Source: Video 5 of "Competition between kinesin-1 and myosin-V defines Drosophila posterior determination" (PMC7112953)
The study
The authors change motor activity and microtubules in Drosophila oocytes and examine where Staufen, an RNA-binding protein used as a proxy for oskar mRNA, is found.

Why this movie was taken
It tests a local manipulation of microtubules in a dissected, living oocyte (late stage 8 for this experiment). The germline expresses LifeAct-SsrA, which labels cortical actin, and Klp10A-GFP-SspB, a microtubule-depolymerising kinesin; 488 nm light makes SsrA and SspB bind. The white box marks the light-stimulated area, at the lateral cortex according to the text. The grey signal is RFP-Staufen (561 nm), the only channel shown. This is the second round in the same sample, after a first round (Video 4) and 30 min in complete darkness. Per the methods, each cycle is 15 blue-light scans at 1 per second, then three RFP images 2.12 s apart, repeated 30 times, so frames are not evenly spaced. The printed clock runs from 0 to about 10 min 54 s. Scale bar 10 µm.

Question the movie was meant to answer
During this second round of local light, does the RFP-Staufen signal change inside or outside the box, and if so where and when?

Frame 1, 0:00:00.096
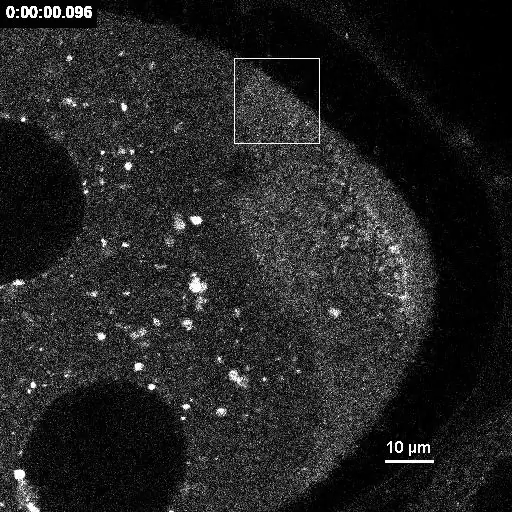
The germline cyst is filmed with the oocyte bulging toward the surrounding follicle cells, which lack the probe and form the dark rim, and with nurse cells on its anterior side, their large nuclei appearing as dark discs. From other work, dynein brings oskar mRNA from nurse cells into the oocyte. There microtubules, with minus ends anchored mostly at the anterior and lateral cortex and fewer at the posterior, give kinesin-1 a weakly biased network toward the posterior pole. At the cortex, myosin-V holds Staufen-oskar complexes on actin while kinesin-1 pulls them off along anchored microtubules (PMC13692671).

The experiment tests whether microtubules at one stretch of lateral cortex help keep Staufen away. Blue light should tether Klp10A to cortical actin there and depolymerise them, so myosin-V might win and Staufen gather in the box. Neither Klp10A nor microtubules are visible, so the effect must be inferred from Staufen.

At the start, RFP-Staufen is diffuse through the oocyte and enriched in a broken, granular band near the posterior, about 6 µm inside the cortex and trailing toward the box side. The band lay equally deep when the first-round movie began, so that round did not displace it; delivery or anchoring is more likely incomplete, as expected around stage 8. The boxed cortex is no brighter than the ooplasm and has no rim, so the signal gained in the first round has disappeared during the dark period. Nurse cells contain bright particles, probably Staufen aggregates or RNP clusters.

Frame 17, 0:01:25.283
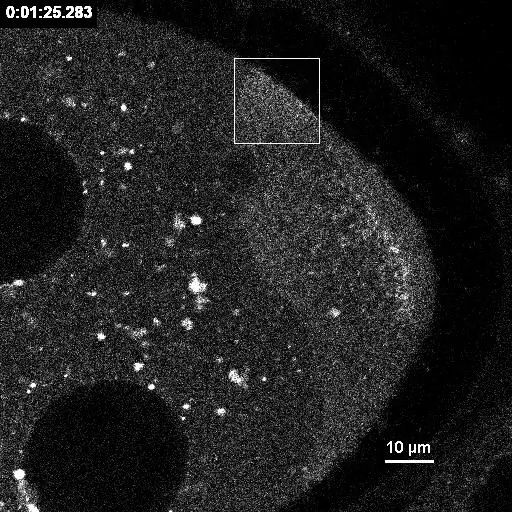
Signal begins to accumulate at the illuminated lateral cortex. Over about four bouts of blue light the boxed membrane gains roughly 40%, and from about one minute a thin rim stands out there, while the neighbouring unlit cortex shows none and fades slightly. If Klp10A is removing microtubules, kinesin-1 would have fewer tracks on which to pull Staufen off, and myosin-V could keep more of the arriving complexes on cortical actin. The cytoplasm beneath gains only a few percent, so the first response belongs to the cortex. No granules travel from the posterior band, so a local source in the ooplasm is more likely. Red emission from light-exposed Klp10A-GFP gathering on the same actin could mimic part of the rim.

The posterior band stays in place and granular. The central ooplasm dims by about a tenth and the band dims with it, which points to bleaching and not to Staufen leaving. Most large nurse-cell particles hardly move, suggesting they are not being actively transported on this timescale.

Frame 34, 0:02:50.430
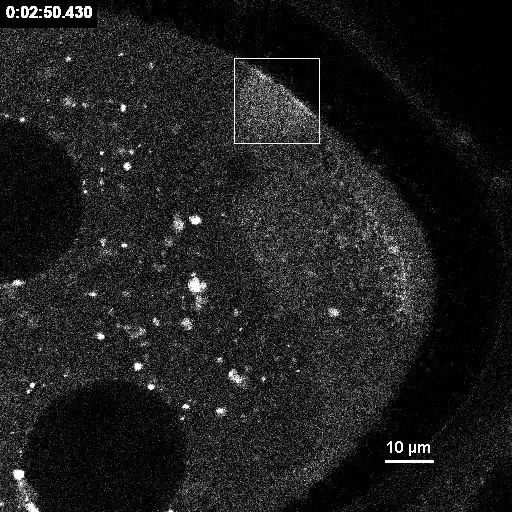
Signal at the illuminated lateral cortex builds clearly: the boxed membrane gains about another quarter over this interval and the rim becomes a distinct line that stops close to the box limits. If the line is Staufen, it fits Klp10A, tethered to cortical actin, clearing microtubules so that kinesin-1 removes fewer complexes and myosin-V keeps them. The thinness of the rim does not separate the explanations, because Staufen held by myosin-V and Klp10A-GFP held by LifeAct would both lie on the same cortical actin.

The haze beneath also brightens, by nearly a tenth, while the rest of the ooplasm fades. It fills the boxed cytoplasm and drops near the box edge. In other work Staufen-oskar particles diffuse only about a micrometre in a minute (PMC13692671), so a sharp edge is still compatible with Staufen particles. But a haze that follows the lit area instead of the membrane is harder to explain by cortical capture alone and may be partly light-induced.

The posterior band keeps its position and granular texture. It fades in step with the ooplasm, on the box side as elsewhere, and no granules travel from it toward the box, so bleaching is the simplest reading.

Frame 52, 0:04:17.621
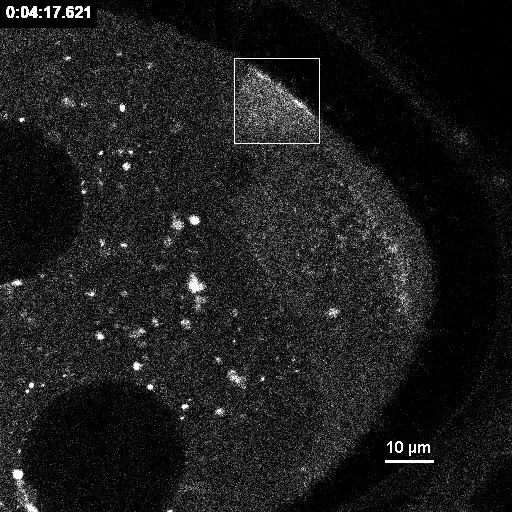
The boxed lateral cortex keeps gaining signal, by about 15%, and the haze beneath by about 7%. The ooplasm outside fades by about 12% in the same time, so relative to it neither gain has slowed; the smaller step at the membrane may simply reflect bleaching of what is already there. The rim is uneven, strongest toward the posterior end of the box, with a second, weaker stretch toward the anterior end and the least signal between them. Klp10A on cortical actin could produce this by clearing microtubules unevenly, so that Staufen lingers where myosin-V and actin are richest. The bright stretches could equally be actin-rich cortex holding more Klp10A-GFP.

The haze still drops steeply at the box limits. Staufen particles as slow as those measured in other oocytes would have blurred the edge by only a few micrometres, so the edge does not exclude them. Photoconverted GFP or a light-induced change in the RFP could also produce a haze that matches the lit area.

The posterior band stays granular and in place and dims only with the ooplasm. No granules travel to the box, leaving local capture as the likelier route for any Staufen in the rim.

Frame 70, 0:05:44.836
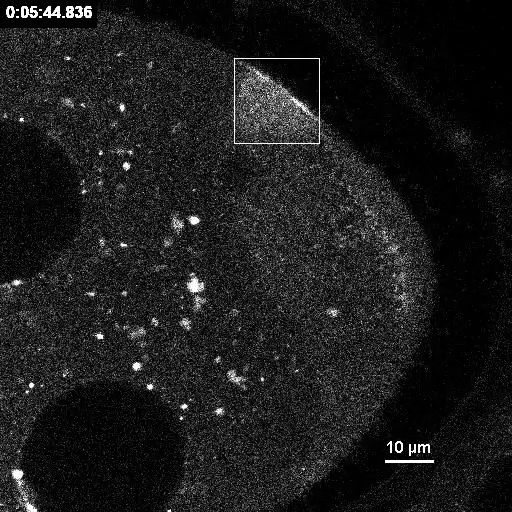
The boxed lateral cortex continues to gain signal at the membrane, by about a tenth. The posterior stretch remains a bright, nearly continuous streak, the anterior stretch is weaker and the membrane between them weaker still. A sheet-like cortical layer fits this better than separate Staufen clusters. Klp10A held on cortical actin could produce it by thinning local microtubules, so that kinesin-1 clears less Staufen from myosin-V. Recruited Klp10A-GFP emitting in the red channel would form a sheet on the same actin, so the shape does not decide between them.

The haze beneath keeps rising steadily, by about 5% while the surrounding ooplasm fades. Its edge remains steep, but ooplasm within a few micrometres of the box is now slightly brighter than expected from the fading elsewhere. No depleted zone surrounds the box, as might be expected if it were drawing a slow Staufen pool out of neighbouring ooplasm; instead a little signal seems to spread outward, or stray blue light acts just beyond the box.

The posterior band remains granular and in place, dimming only with the ooplasm. No granules move between band and box, so this round has not measurably redirected the posterior pool. The nurse-cell particles also barely move.

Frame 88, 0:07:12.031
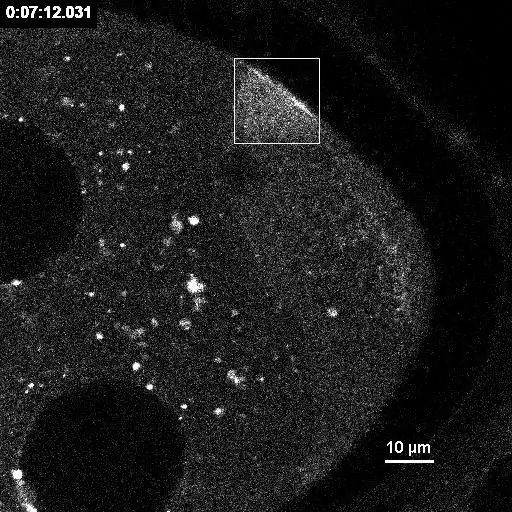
The boxed lateral cortex gains signal more slowly than before, by about 4%. The posterior stretch of the rim almost pauses, while the middle of the boxed membrane still brightens. This is not a true plateau: the ooplasm outside loses about 7% over the same interval, so relative to it the membrane still rises. Binding may be starting to saturate, because LifeAct anchors, Klp10A or myosin-V sites are filling, or new signal may arrive at a falling rate while bleaching removes more of what is there. None of these identifies the rim as Staufen or as Klp10A-GFP.

The haze also creeps up. Its edge is steep, with a weak excess within a few micrometres of the box, and the neighbouring unlit membrane gains no rim. The posterior band remains granular and about 6 µm inside the cortex, and its granules keep their places, with no shift toward either the box or the posterior membrane. Any microtubule loss thus has no visible effect on the distant Staufen pool.

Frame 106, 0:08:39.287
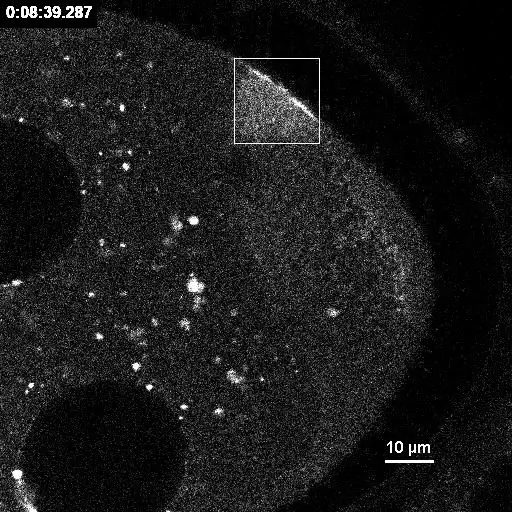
The boxed lateral cortex keeps gaining slowly, by about 6%, and most of this gain falls on the posterior stretch, already the strongest. The anterior and middle stretches rise less, so the rim is becoming stronger without becoming more even. Cortical actin may still be taking up Klp10A, and Staufen could be following as local microtubules are lost, most readily where the cortex already holds most. The signal stays in a thin sheet and builds no cap reaching into the ooplasm. That shape follows the actin layer, as expected for Staufen retained by myosin-V and for Klp10A-GFP held by LifeAct alike.

The haze beneath rises a little more and still fades out within a few micrometres of the box limits. The posterior Staufen band stays granular and set inside the cortex, with no granules moving toward the box. The response thus remains confined to the lit region and its immediate edge, without visible redirection of the posterior pool.

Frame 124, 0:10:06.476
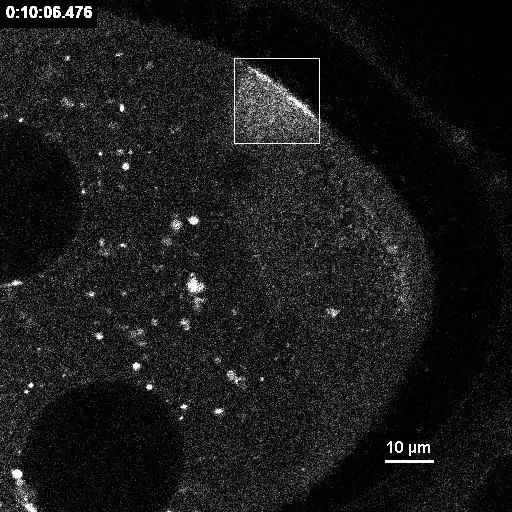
The boxed lateral cortex continues to strengthen, by about 6% and along the whole boxed membrane, although the ooplasm outside goes on dimming by about the same fraction. Gain and loss at that membrane are therefore not balanced yet. Cortical actin may still be adding Klp10A, or further microtubule loss may be letting myosin-V keep more Staufen. The rim remains strongest toward the posterior end and does not deepen into a cap, so whatever is accumulating stays bound within the thin cortical layer. The haze beneath has stopped rising, which shows that cortex and cytoplasm need not follow the same balance.

Around the box, ooplasm within about 5 µm is modestly brighter than expected from the general fading, so some signal has probably spread from the lit cytoplasm. The posterior Staufen band keeps its granules, its depth and its contrast with the ooplasm, and nothing advances from it toward the box. The posterior pool remains in place even after ten minutes.

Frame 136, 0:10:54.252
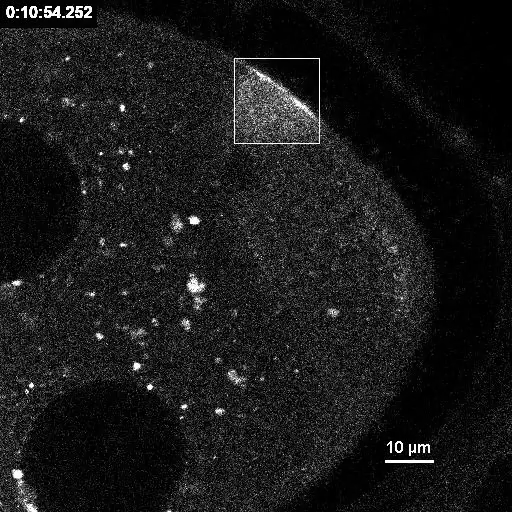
The boxed lateral cortex shows no further gain over the last few light bouts, and the haze and the ooplasm outside are also nearly steady. This may be the start of a balance, but three bouts are too few to tell it from a pause. Across the few seconds of images after each bout the rim loses only 1 to 2%, less than the ooplasm loses to the imaging itself. That is expected if Klp10A stays tethered to cortical actin between bouts, since a related light-induced pair releases with a half-time of about 20 s (PMC10393062), but Staufen retained at the cortex would look the same.

The posterior Staufen band remains granular and about 6 µm inside the cortex; the granule pattern seen at the start is still recognisable in the same places. Over this round, then, signal rises inside the box, at the membrane from about one minute onward and more gently in the cytoplasm beneath, with a faint spread of a few micrometres beyond it. That is compatible with local Staufen capture after microtubule loss, but the movie shows no delivery from the posterior pool. An illuminated oocyte with Klp10A-GFP but no RFP-Staufen, and one with RFP-Staufen but no Klp10A, would be needed to separate capture from light-induced signal.

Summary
In the oocyte, oskar mRNA arrives from nurse cells by dynein and, with Staufen, is moved posteriorly by kinesin-1 along a weakly biased microtubule network; at the cortex, myosin-V retains the complexes on actin while kinesin-1 removes them (known from other work, PMC13692671). Here, blue light should tether Klp10A to lateral cortical actin and remove local microtubules, so that less Staufen is cleared from that membrane. In the study's companion movie with the same light settings, a microtubule probe falls by about a third in the box.

At the start, the oocyte holds diffuse Staufen and a granular posterior band about 6 µm inside the cortex; the rim and haze made in the first round have gone after 30 min in the dark. From about 1 min a thin rim appears on the boxed membrane, clear by 2:50. It keeps strengthening to about 2.5 times its starting signal near 10 min, most slowly between 5:44 and 7:12, and is level over the last few bouts. The haze beneath rises steadily by about a third over roughly eight minutes, then levels. The ooplasm and posterior band fade together by nearly half, in keeping with bleaching: the first round, with a third as many images, faded them about a third as fast per round. The band's granules stay in place. These changes are compatible with local Staufen capture, but neither microtubules nor Klp10A is visible.

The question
Partly answered. The RFP-channel signal clearly changes inside the box: the cortex gains a rim from about 1 min, evident at 2:50 and still rising at 10:06, and the cytoplasm beneath brightens until about 8:40. Outside the box, the neighbouring cortex gains no rim, the posterior band keeps its position, and the ooplasm dims; only ooplasm within about 5 µm of the box ends slightly brighter than this dimming predicts. No granules travel to the box. The movie does not establish that the new signal is Staufen. Against simple leakage from Klp10A-GFP, the microtubule-probe movie shows no new rim or haze under the same light, though its probe is different and may hide a weak one. In the multi-site movie, a cortical rim also remains for more than 20 min after light leaves the first box, far longer than a related light-induced pair stays bound (half-time about 20 s, PMC10393062). Against pure cortical capture, a box in the central ooplasm of that movie gains the same square haze. Staufen relocalisation is plausible for the rim and less certain for the haze.

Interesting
1. The boxed cytoplasm keeps a steep-edged haze for over ten minutes, with only a shallow spread outside and no depleted zone around it. In the multi-site movie such a haze also forms away from the cortex, and after the light moves on it spreads and fades slowly. Slowly diffusing Staufen held on the cytoplasmic actin mesh, photoconverted GFP or light-altered RFP could explain it. I am confident of the pattern, not its cause. Illuminating oocytes with GFP but no RFP-Staufen, and with RFP-Staufen but no Klp10A, would separate these.

2. The boxed membrane fills unevenly: posterior and anterior stretches rise together from the start, the posterior one faster, with a weaker stretch between. Cortical actin, and therefore Klp10A anchors and myosin-V tracks, may vary along the membrane; focus or membrane tilt could also explain it. I am fairly sure of the pattern. Imaging LifeAct, GFP and microtubules through depth would test it.

3. Posterior Staufen remains about 6 µm inside the cortex, and its granules hardly move for ten minutes. It was equally deep when the first round began, and the other oocyte in the multi-site movie also holds a band inside its posterior cortex before its first box is lit for long, so local illumination did not displace it. It may be awaiting anchoring, or be held where microtubule plus ends cluster; expressing Klp10A could itself contribute. I am sure of the position and unsure of the reason. Oocytes of the same stage without Klp10A, filmed with plus-end and posterior-cortex markers, would help.

